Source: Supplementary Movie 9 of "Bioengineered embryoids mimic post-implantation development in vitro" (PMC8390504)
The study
The authors grow mouse embryonic stem cells (ESCs) and mouse trophoblast stem cells (TSCs) as separate aggregates in hydrogel microwells, join one of each at 72-75 h in a low-attachment well, and follow the joined structure ("EpiTS embryoid") in serum-free N2B27 medium. They vary aggregate size, epithelial organisation and signalling.

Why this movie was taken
It belongs to a set comparing untreated embryoids with ones given a WNT, TGF-β or BMP pathway inhibitor. Here the embryoid (about 100 ESCs and 100 TSCs seeded per well, ESC aggregate epithelialized with Matrigel) received the TGF-β pathway inhibitor LeftyA, 200 ng/ml, from 96 to 120 h. Brightfield is grey; red is the T/Bra (Brachyury) mCherry reporter in the ESC-derived part; green is GFP in the TSCs. The ESC line also carries a Sox1:GFP reporter, which the movie legend does not mention. Single panel, one frame every 2 h; the printed clock runs from 98 to 168 h of culture. The first frame has a black border. Scale bar 200 µm.

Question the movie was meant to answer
With LeftyA given in this window, does T/Bra reporter signal appear, when and where, and how do the embryoid's size and shape change?

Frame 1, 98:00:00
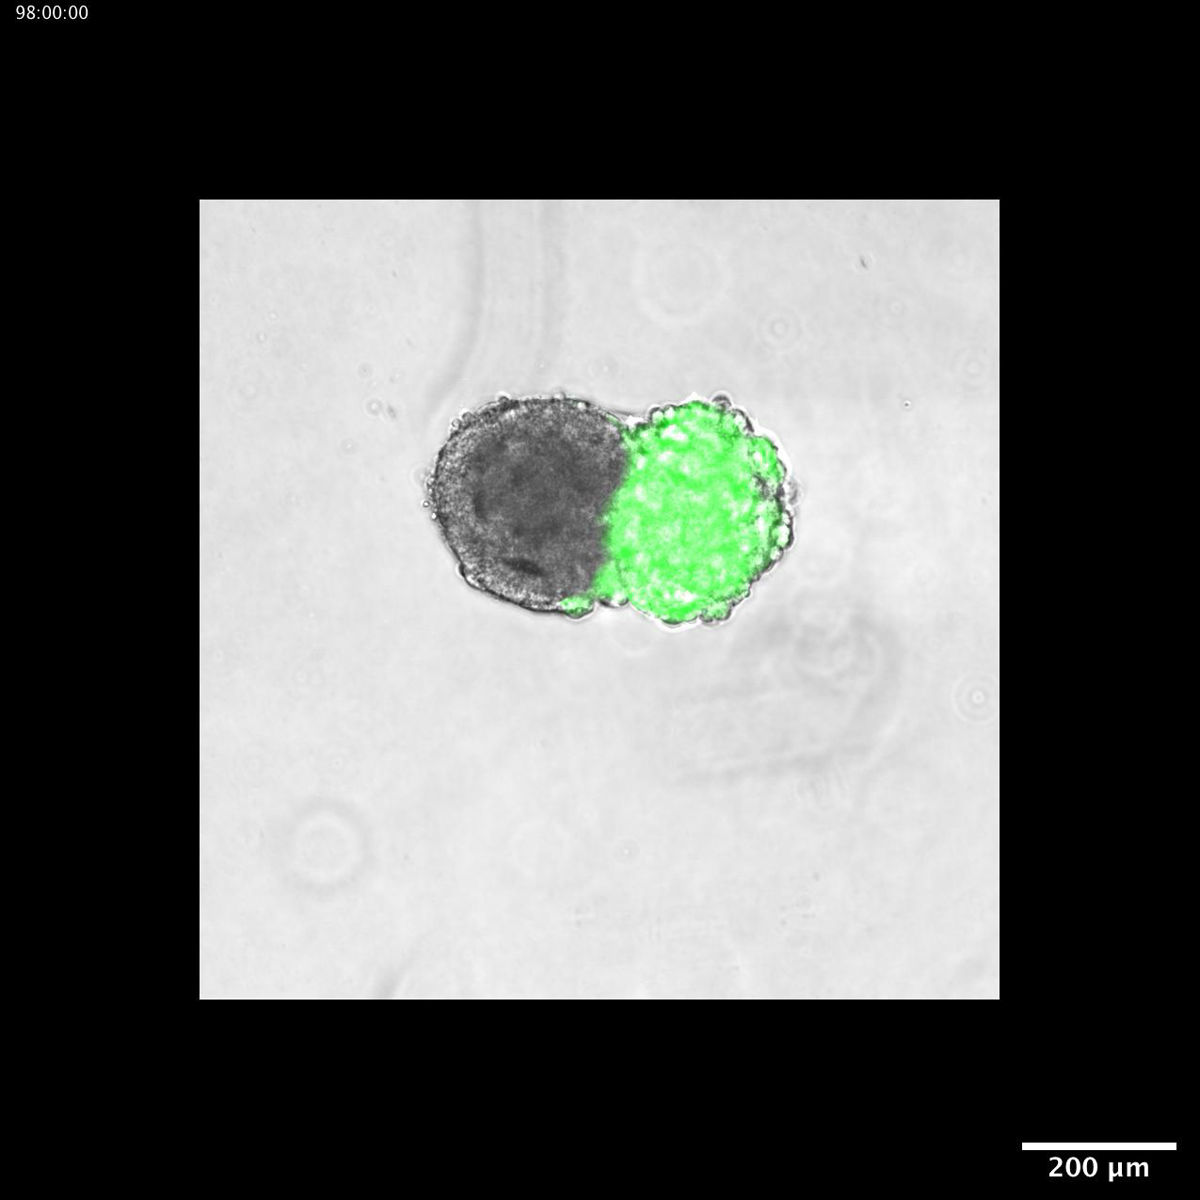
This embryoid pairs two embryonic lineages: ESCs standing in for the epiblast, and GFP-labelled TSCs standing in for the extraembryonic ectoderm. In the mouse embryo, epiblast Nodal helps sustain BMP4 in the extraembryonic ectoderm. BMP4 in turn induces Wnt3 in the epiblast (PMC10418709), and WNT and Nodal together switch on T/Bra at the posterior side, where the primitive streak forms. LeftyA is a secreted antagonist that blocks Nodal, notably by occupying its EGF-CFC co-receptors such as Cripto (PMC340941). The experiment therefore asks whether T/Bra can start, localize and drive elongation when Nodal input is lowered from 96 to 120 h. One caution: the companion movies labelled Dkk1 and Noggin show this same embryoid frame for frame, so which inhibitor it received is not certain, and LeftyA is used here as labelled.

Two hours into treatment, the lineages have joined but remain sorted in this view, meeting at a broad, sharp interface with only a few TSCs lying along the adjacent ESC flank. The whole structure is roughly 470 µm long, with two similarly sized compartments. The ESC part has a smooth, taut outline and a paler rim around a darker core, consistent with an epithelialized layer, though brightfield cannot prove a lumen. The TSC part is knobbly, with rounded cells bulging from its surface. No T/Bra reporter is detectable, so the ESCs show no sign of mesodermal or streak-like commitment yet, and neither compartment has elongated.

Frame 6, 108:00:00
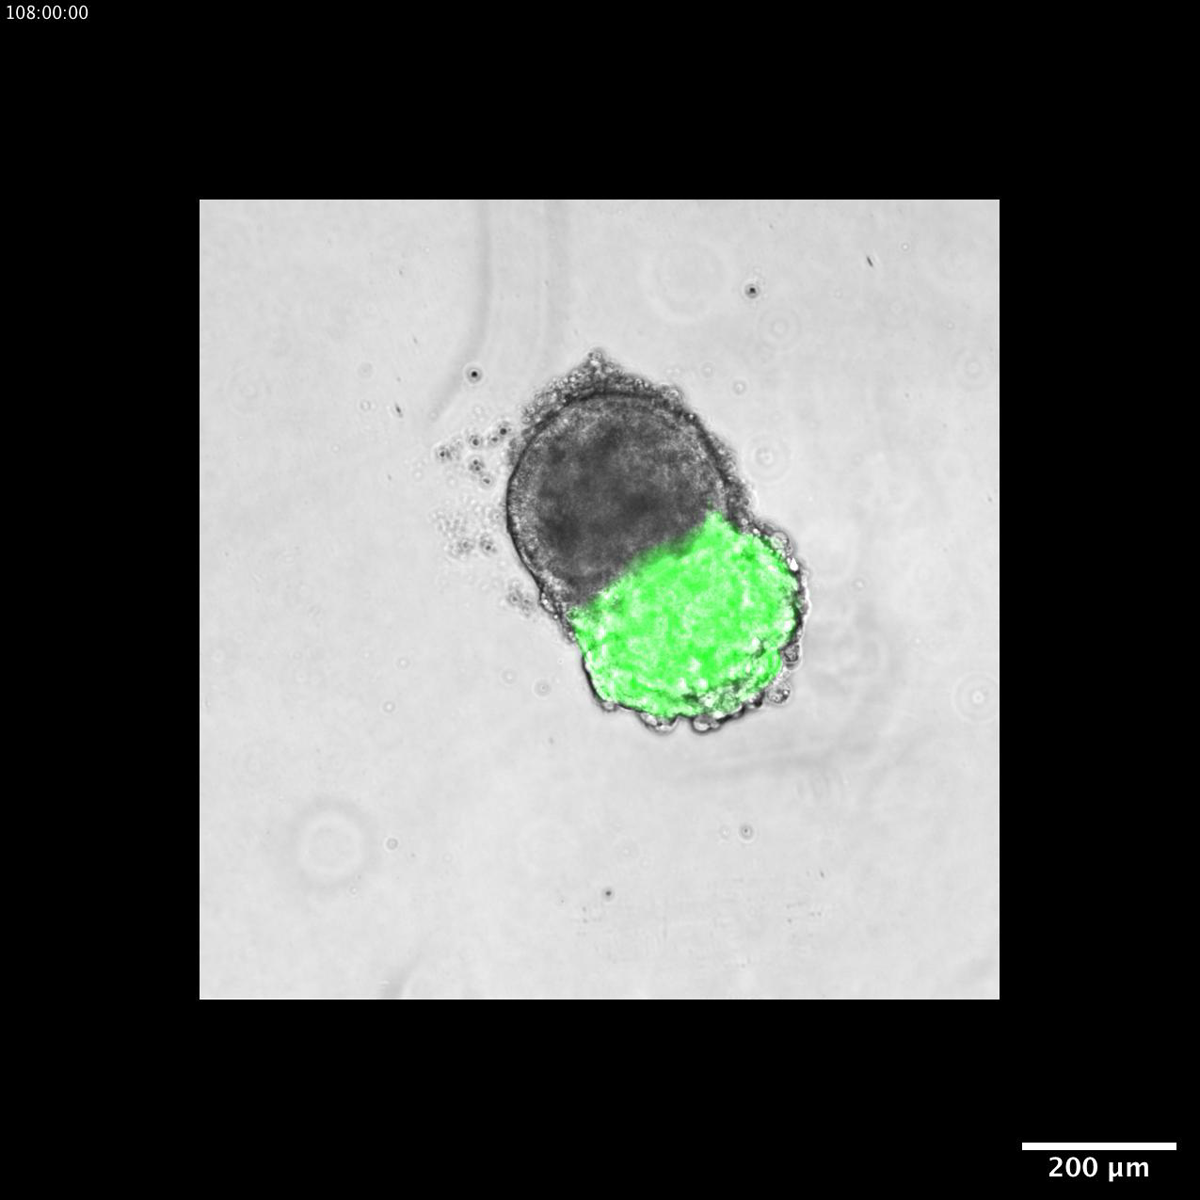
The joined lineages consolidate into a more continuous, capsule-like body, but the ESCs remain T/Bra-negative 12 h into the LeftyA window. The notches where the two aggregates met become shallower, as expected if adhesion and surface tension are smoothing the junction. The visible lineage boundary stays broad and sharp. The few TSCs beside the ESC flank are no longer distinguishable by 106 h; they may have rejoined their compartment, died or turned out of view as the free-floating embryoid rotated.

The ESC compartment rounds up within a clearer, smooth rim, suggesting that its epithelium remains intact. From about 102–104 h, GFP-negative rounded cells and fragments gather outside this rim and some detach. They are probably dying ESCs excluded from the epithelium, although brightfield cannot establish their origin or death. Excluding this loose material, total length is nearly unchanged, so there is no axial elongation. An untreated embryoid in a companion movie is also T/Bra-negative at this age, so the absence here is what an early stage would give and is not evidence of Nodal inhibition.

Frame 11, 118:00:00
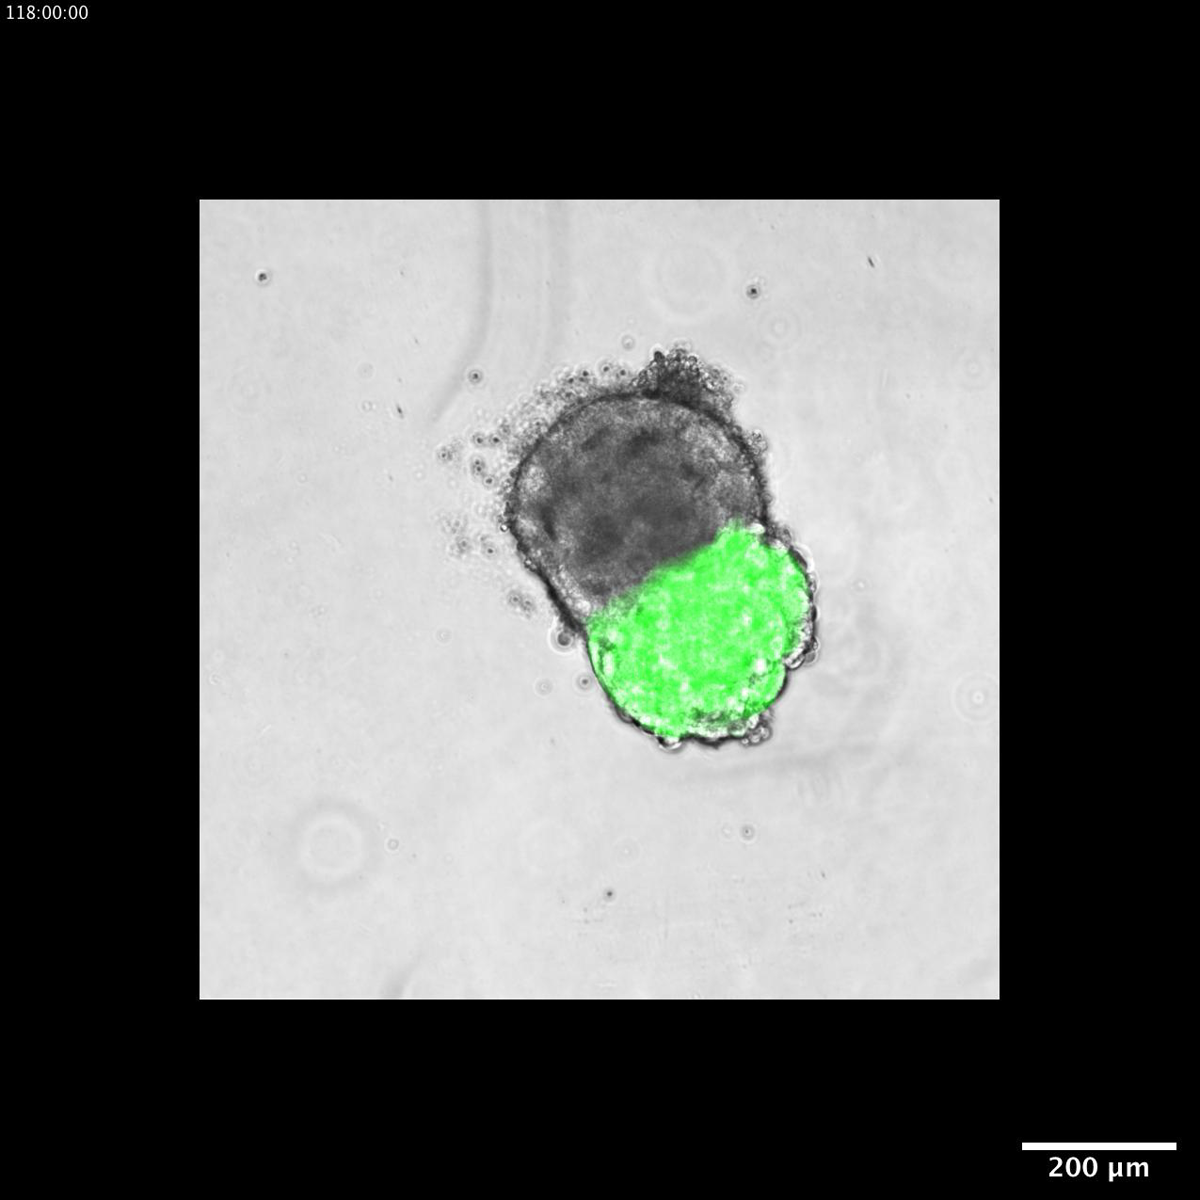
The ESC compartment grows while remaining uncommitted by this reporter: T/Bra is still undetectable after 22 h of the LeftyA window, near the end of treatment. It widens gradually, from about 280 to 320 µm, within a smooth outline, whereas the TSC compartment changes little in size. Proliferation in an intact epithelium probably drives this, though fluid accumulation or flattening could contribute. The ESC interior becomes paler and more mottled with dark patches, which may reflect internal remodelling or trapped dead cells; brightfield cannot distinguish these.

Total length barely changes, so this is broadening rather than axial extension. The main lineage boundary stays sharp in this view, and no GFP is seen within the ESC part, giving no sign of Sox1 reporter activation either. Shed cells and fragments collect into a clump at the ESC pole opposite the TSCs, outside the epithelial boundary; this is not a tissue outgrowth. An untreated companion embryoid forms a similar clump at this age, so the shedding does not point to the inhibitor. The TSC surface becomes somewhat smoother as fewer rounded cells protrude, consistent with compaction or shedding.

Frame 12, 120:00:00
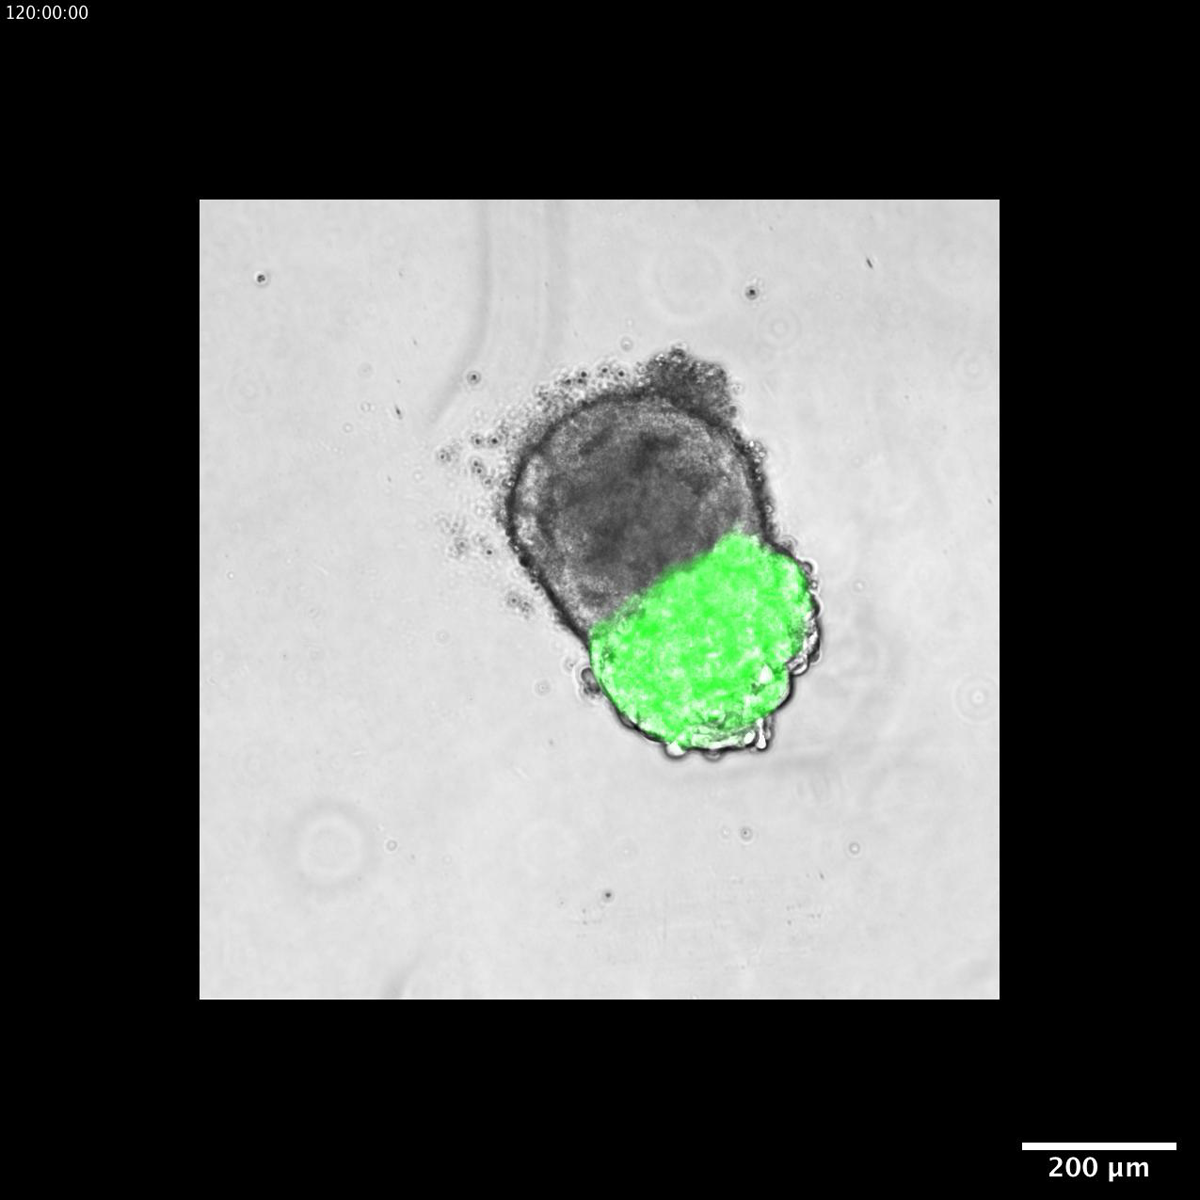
The ESC compartment reaches the end of the LeftyA window without detectable T/Bra reporter, so none of its cells has visibly entered a streak-like state during treatment. Transcription could have begun unseen, because mCherry must accumulate and mature before it shows. From here, Nodal signalling may recover as the inhibitor is withdrawn, so a later T/Bra signal would show that competence was retained. It would not by itself show delay, because an untreated embryoid in a companion movie is also T/Bra-negative at 120 h.

Little changes structurally over these two hours. The ESC epithelium keeps its smooth outline and width, and the TSCs stay behind a sharp boundary in this view. The TSC compartment sits slightly farther from the opposite ESC pole, and the flank between them looks straighter. This could be slight ESC growth along the axis, but the shift is too small to distinguish from a tilt of the floating embryoid. The shed-cell clump at the ESC pole looks more compact and remains outside the epithelium.

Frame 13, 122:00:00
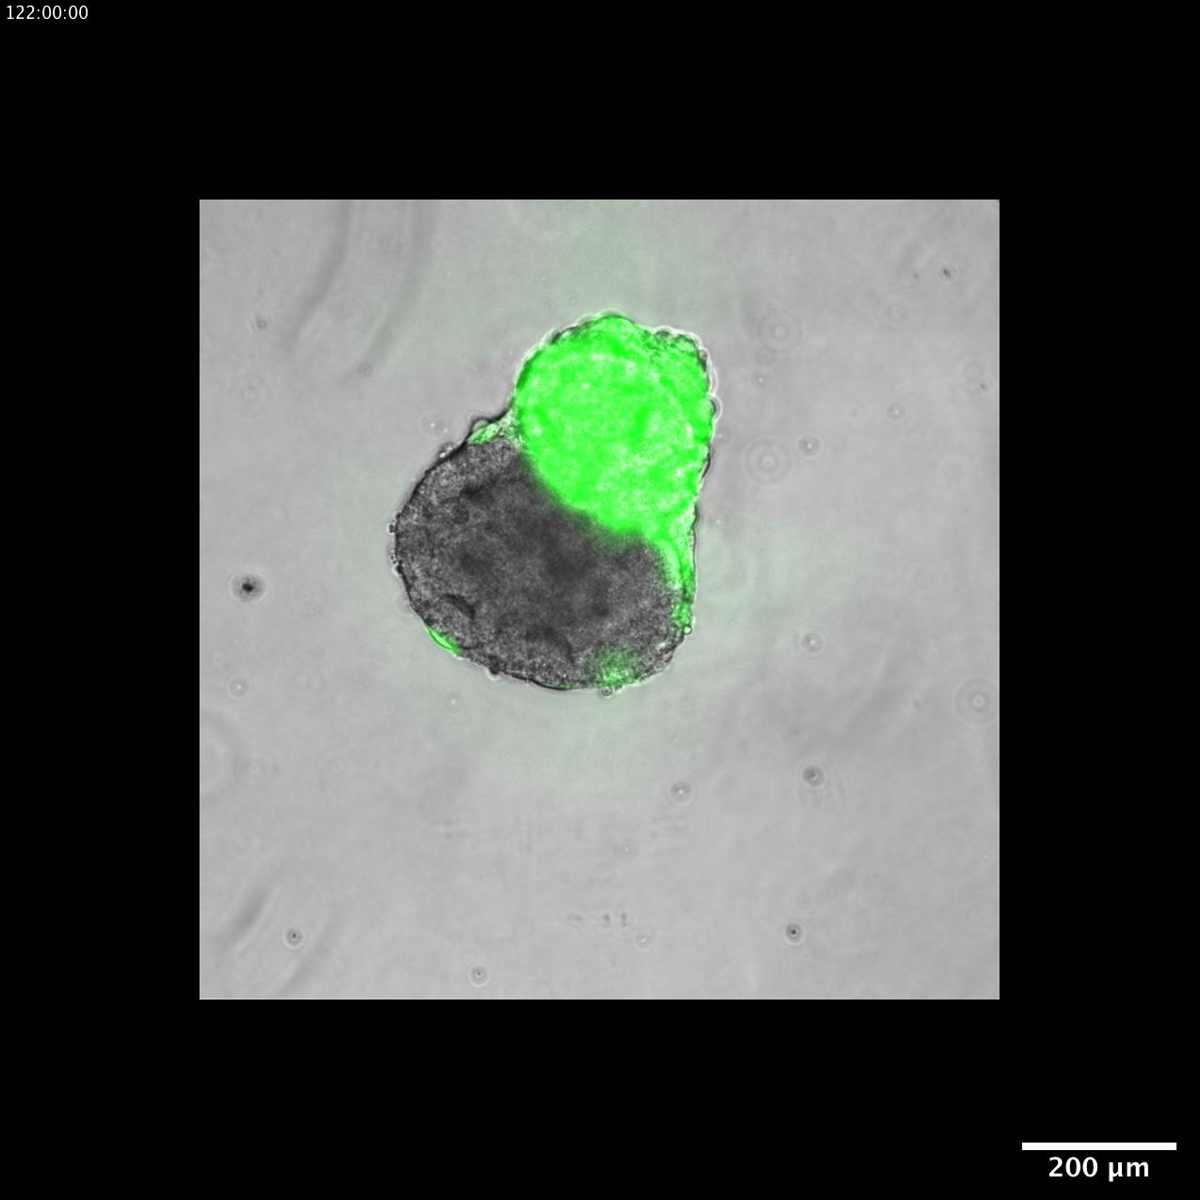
The end of LeftyA treatment coincides with an abrupt reorientation of the embryoid and the loss of almost all its shed cells, including the polar clump. Medium exchange at 120 h probably washed these away, supporting the view that they were loosely attached debris; an untreated companion embryoid is also turned and re-imaged at this step. T/Bra remains undetectable, but two hours is too short to judge recovery of Nodal signalling.

The main lineage boundary persists, but GFP-positive cells now form a tongue along one ESC flank, a small group at the opposite notch and two separate patches near the far ESC pole. Reaching that pole from the TSC mass within two hours would require implausibly fast migration, so these are probably TSCs spread over the ESC surface and previously hidden; the flattened peripheral sliver fits this. The lineages are therefore probably less completely sorted than the earlier view could show. GFP also becomes brighter and larger in the untreated embryoid at the same step, so altered imaging may simply have revealed dim cells, and weak Sox1 reporter activation could explain the diffuse patch. The ESC part's broader outline may reflect the new view rather than sudden growth.

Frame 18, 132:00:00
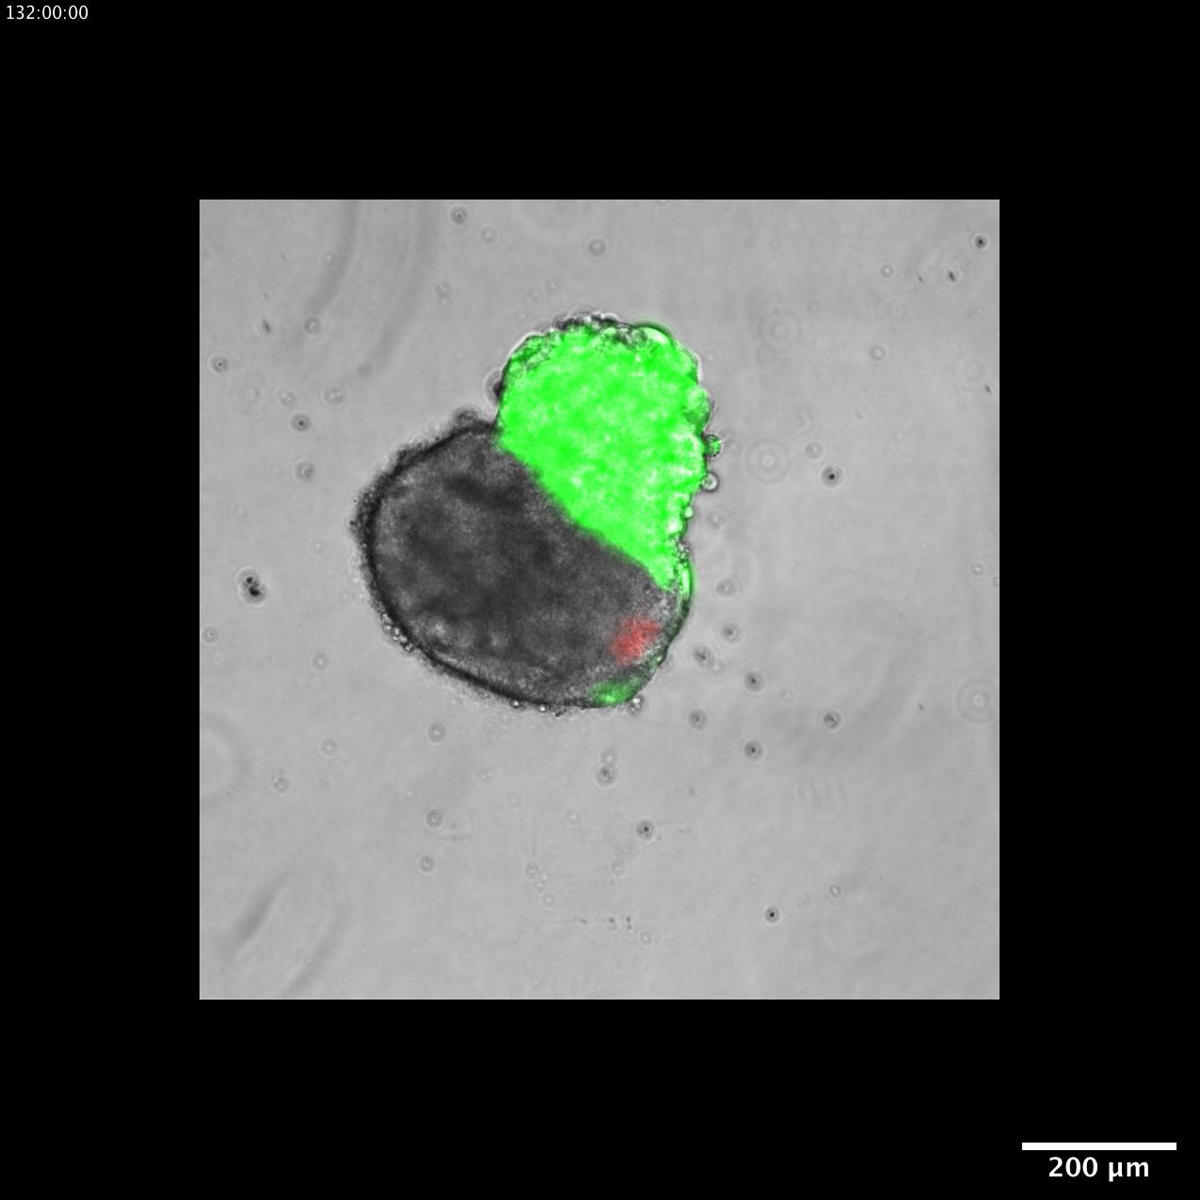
The ESC compartment breaks symmetry: a T/Bra-positive domain appears faintly at 130 h and is clearly larger and brighter by 132 h, about 12 h after the inhibitor window ended. If the embryoid received LeftyA as labelled, that exposure did not abolish competence for a streak-like state, and recovered Nodal signalling may have permitted it. Delay is not shown: of two untreated companion embryoids, one already has T/Bra at 123 h, whereas the other shows only faint internal signal at 124–136 h. Since mCherry needs time to mature, transcription probably began earlier; the increase could reflect newly activated cells or accumulating reporter.

The domain, about 60 µm across, lies on one flank near one end of the TSC boundary, beside the surface GFP-positive cells. TSC-derived BMP acting through WNT could bias this site, but most of the boundary remains T/Bra-negative, so contact alone is insufficient. The persistent GFP patch near the far pole now hugs the surface, favouring stray TSCs over Sox1 activation.

The ESC part grows by about a quarter in projected area over these 10 h, mainly by extending some 50 µm at its T/Bra-negative side, where new shed cells collect. There is still no outgrowth led by the T/Bra domain.

